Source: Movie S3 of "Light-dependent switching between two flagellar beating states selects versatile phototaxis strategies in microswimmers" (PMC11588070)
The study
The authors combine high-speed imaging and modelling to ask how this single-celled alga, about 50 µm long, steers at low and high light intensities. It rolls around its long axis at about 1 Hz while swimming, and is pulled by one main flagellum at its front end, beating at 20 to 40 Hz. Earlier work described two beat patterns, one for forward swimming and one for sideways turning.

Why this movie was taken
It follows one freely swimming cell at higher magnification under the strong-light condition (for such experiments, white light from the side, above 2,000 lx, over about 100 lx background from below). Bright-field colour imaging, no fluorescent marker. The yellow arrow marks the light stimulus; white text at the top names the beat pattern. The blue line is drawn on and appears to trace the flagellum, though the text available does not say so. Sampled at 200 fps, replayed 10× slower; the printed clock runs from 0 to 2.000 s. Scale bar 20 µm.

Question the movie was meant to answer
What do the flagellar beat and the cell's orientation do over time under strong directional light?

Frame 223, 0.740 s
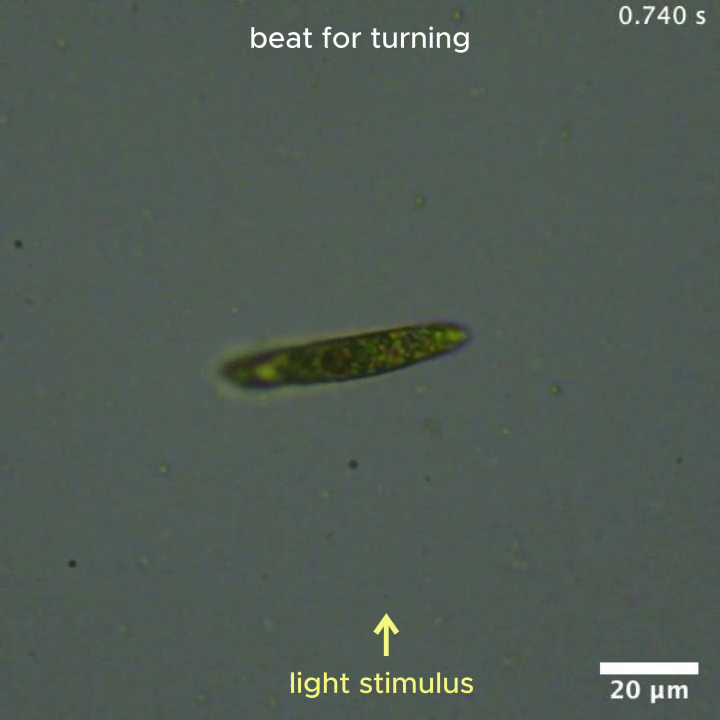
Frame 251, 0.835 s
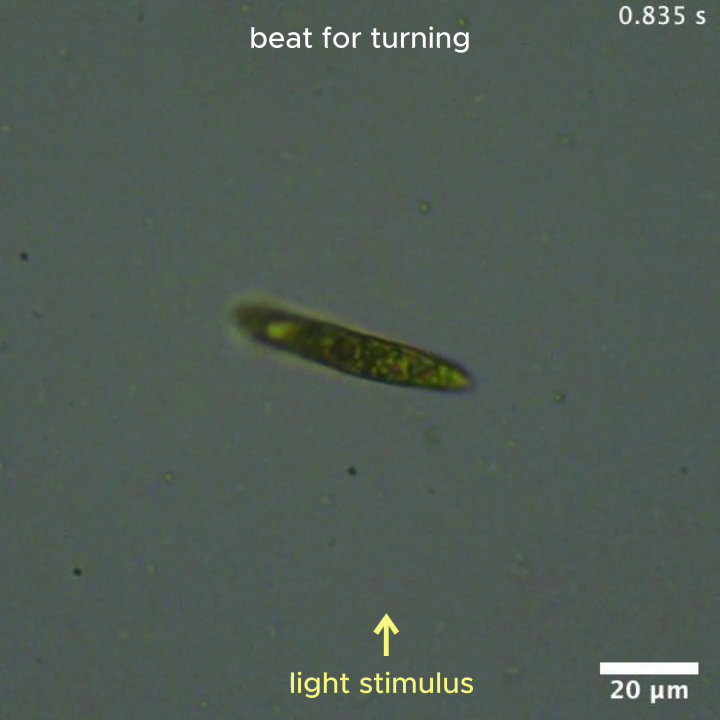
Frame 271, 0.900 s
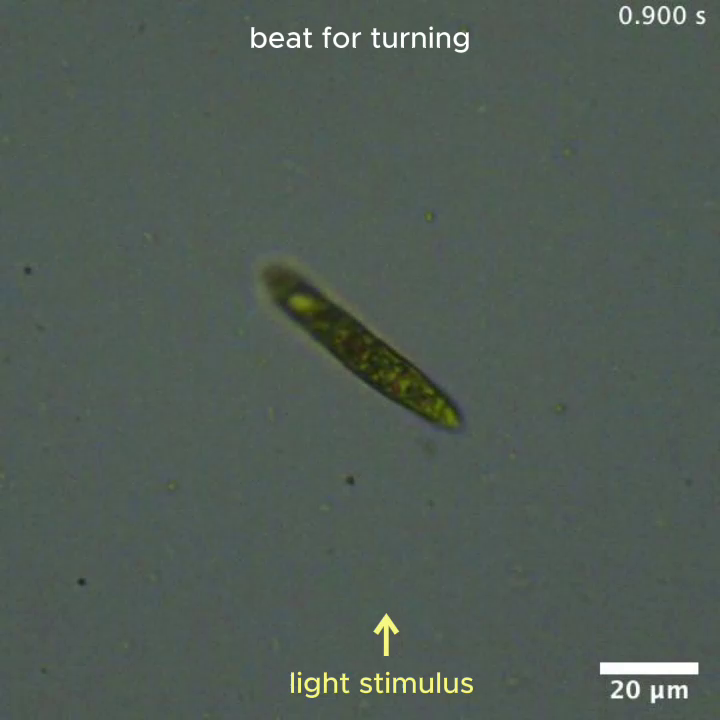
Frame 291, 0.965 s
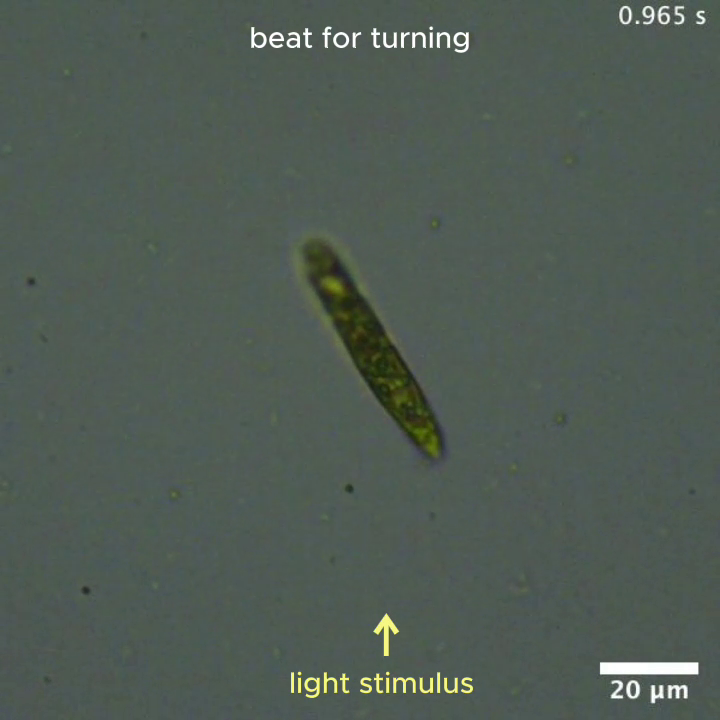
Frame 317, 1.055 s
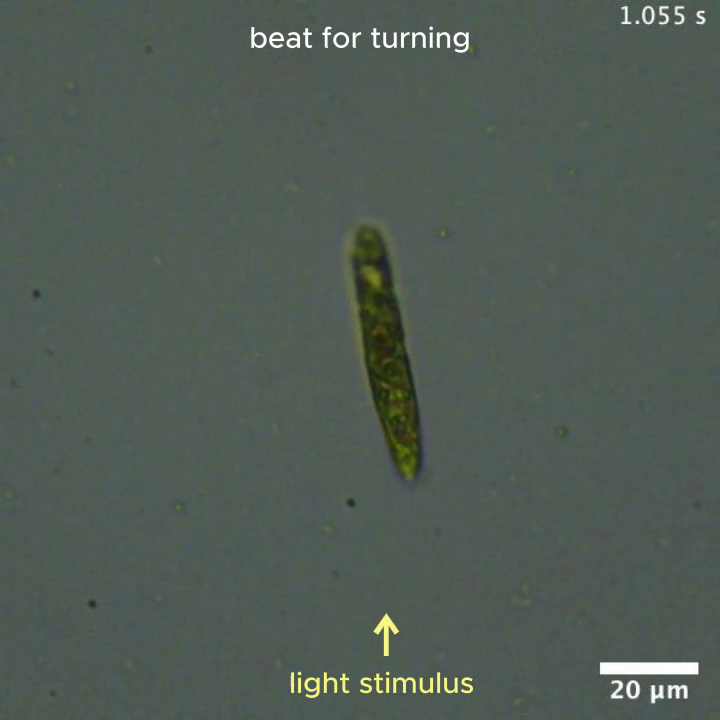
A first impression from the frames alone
Turning kicks nearly double just after broadside and then shrink, while their timing barely changes. Seen: stepwise kicks of roughly 10° while the cell faces the source become about 18-20° around and after broadside (about 0.76-0.88 s). They then fall through about 15-16° and 14° to about 10°, and the pauses stay near 55 ms apart. A binary switch between two fixed beats predicts equal kicks. Inference: stroke strength may be graded within the turning beat, perhaps by light at the photoreceptor with a lag. The cell also tilts out of focus, which exaggerates in-plane angles. However, its apparent length drops only about 5-7%, so projection alone should change kick size by about 10-25%, not nearly twofold. Blurring makes that length uncertain, and no flagellum is traced here. Changing distance from a wall is another explanation.

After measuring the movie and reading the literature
Turning strokes of one Euglena vary in size
In one turn of one Euglena swimming away from strong light, nine flagellar strokes each rotated the cell about 10 degrees, then five in a row rotated it 14-20 degrees (about 13-17 after correcting for tilt) as it passed side-on to the light, with little change in stroke timing; the cause was not tested.

A Euglena under strong light turns from facing the lamp to facing away in about 17 strokes. I asked whether those strokes are equal, as a strict reading of a two-beat switch would suggest. The limits come first: this is one turn of one cell, none of the four other movies I opened can test it, the flagellum could not be seen in the key interval, and the angle-to-light test went against the proposed cause.

The strokes are not equal. An outline fit with the printed clock gives nine strokes of 9.6 ± 1.0°, then 17.9, 20.1, 15.2, 16.0, 14.1, 11.4, 10.1 and 7.3°. Pauses stay 45-60 ms apart, so these are not merged strokes. The large kicks are faster and last longer. The first reader's kick sizes hold up.

One supporting argument does not. The cell foreshortens by 13-14%, not 5-7%. Outline length and an independent fit to body texture agree on a tilt of about 30°. Including tilt, strokes are 9.8 ± 1.0° before and 15.5, 17.3, 13.1, 14.5, 12.9, 10.5, 11.2 and 7.8° after. The rise is 1.6-1.8 fold; projection alone would need tilts of 47-61°.

The proposed cause is weaker. If stroke strength followed body angle to the light, strokes at equal angles before and after broadside should match. They do not: 9.6 against 14.3° at 32°, 9.9 against 14.4° at 52°. Strokes stay flat until 13° short of broadside, then jump in one beat, and a simple lag helps little. The later decline does follow the cosine of the angle (r = 0.92, eight strokes), but elapsed time would look the same. Two results count against a simply stronger beat: sideways speed did not rise with the larger kicks (coarse), and the jump coincides with the tilt plateau, so wall distance or altered beat plane are live rivals. Nearby specks neither show nor exclude a glass surface. Roll and receptor shading were not measured.

The paper says a turning beat redirects the cell by about 20°. Here only 2 of 17 strokes come near that, and 10 of 17 lie between 9 and 11.5°. Its model already grades turning with the light signal, or draws a random strength. I found no measured stroke-by-stroke profile, though Figs 1, 3, 5 and 7 were known only by caption. The 2018 paper behind the 20° figure could not be read, so priority is uncertain.

My judgement: real unequal strokes in this one turn, a modest example of something the authors' model allows. A change in the beat itself is somewhat more likely than not (about 55%); grading by light is possible (about 20%). Many cells filmed in 3D, flagellum visible, far from walls, with light stepped mid-turn, would decide.

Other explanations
1. Projection of a tilted cell: real but partial; lowers the peak from 2.1 to 1.8 fold. As sole cause about 5%.
2. Changing distance from a wall, or depth-dependent drag: the tilt plateau (about 30°) begins at the same stroke as the jump, which favours it; a 30° tilt moves the front about 12 µm in depth (inference). Unchanged sideways speed does not favour it clearly either. Specks shift relative to each other by several pixels, so they are not clearly stuck to glass; wall position is unknown and the chamber used for S3 is not stated in what I read. About 25%.
3. Roll re-aiming a constant kick out of plane: included in the 3D sizes, which still jump; would need a tilt error larger than my two measures suggest. About 15%. The sign of the tilt was not determined.
4. Merged double strokes: excluded by unchanged pause intervals.
5. Time since the turn began, or beat variability independent of light: cannot be separated from light with one turn. It is a large share of the 55%.
6. Splice or annotation error: clock continuous over 0.685-0.920 s, no frame-difference jump.

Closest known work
Nearest opened: PMC11588070 (source): about 20° per turning beat; model with graded or random response strength; no stroke-by-stroke profile found. What is left as new is only the measured profile in one turn: most strokes near 10°, a one-stroke jump, then a decline.
Tsang 2018 Nature Physics (not opened; known only through citations): the origin of the 20° figure and beat switching. It may contain per-beat data, so novelty is not established.
PMC10894875 (opened at passages): under constant high light the cell turns 60° per 400 ms, 120° per 800 ms and so on, an even average rate (150°/s), no per-stroke sizes. Here the turn is uneven.
PMC8075587 (opened at passages): mechanics of the swimming beat; says flagellar extension changes with light, citing Tsang 2018; no turning kicks.
PMC5325543 (opened at passages): step-up responses; no stroke resolution.

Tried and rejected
- Angle-only (cosine) law, with or without lag: flat before broadside, r = 0.53 without lag and at best 0.68.
- Projection alone.
- Recovering the flagellum in the blurred interval by background subtraction: nothing usable.
- Proving a nearby wall from particles: inconclusive; one track jumped and was discarded.
- Cell translation relative to background: coarse, and unreliable at 1.3-1.6 s when the background moves fast, probably the stage. Sideways speed did not rise with the larger kicks, which counts against a simply stronger stroke.
- Micropipette movies as a beat-amplitude control: the file named S8 shows darkness to low light, S10 medium to high, S11 high to medium, so names and contents do not match the list. Tracings are sparse and gave no clean stroke size.

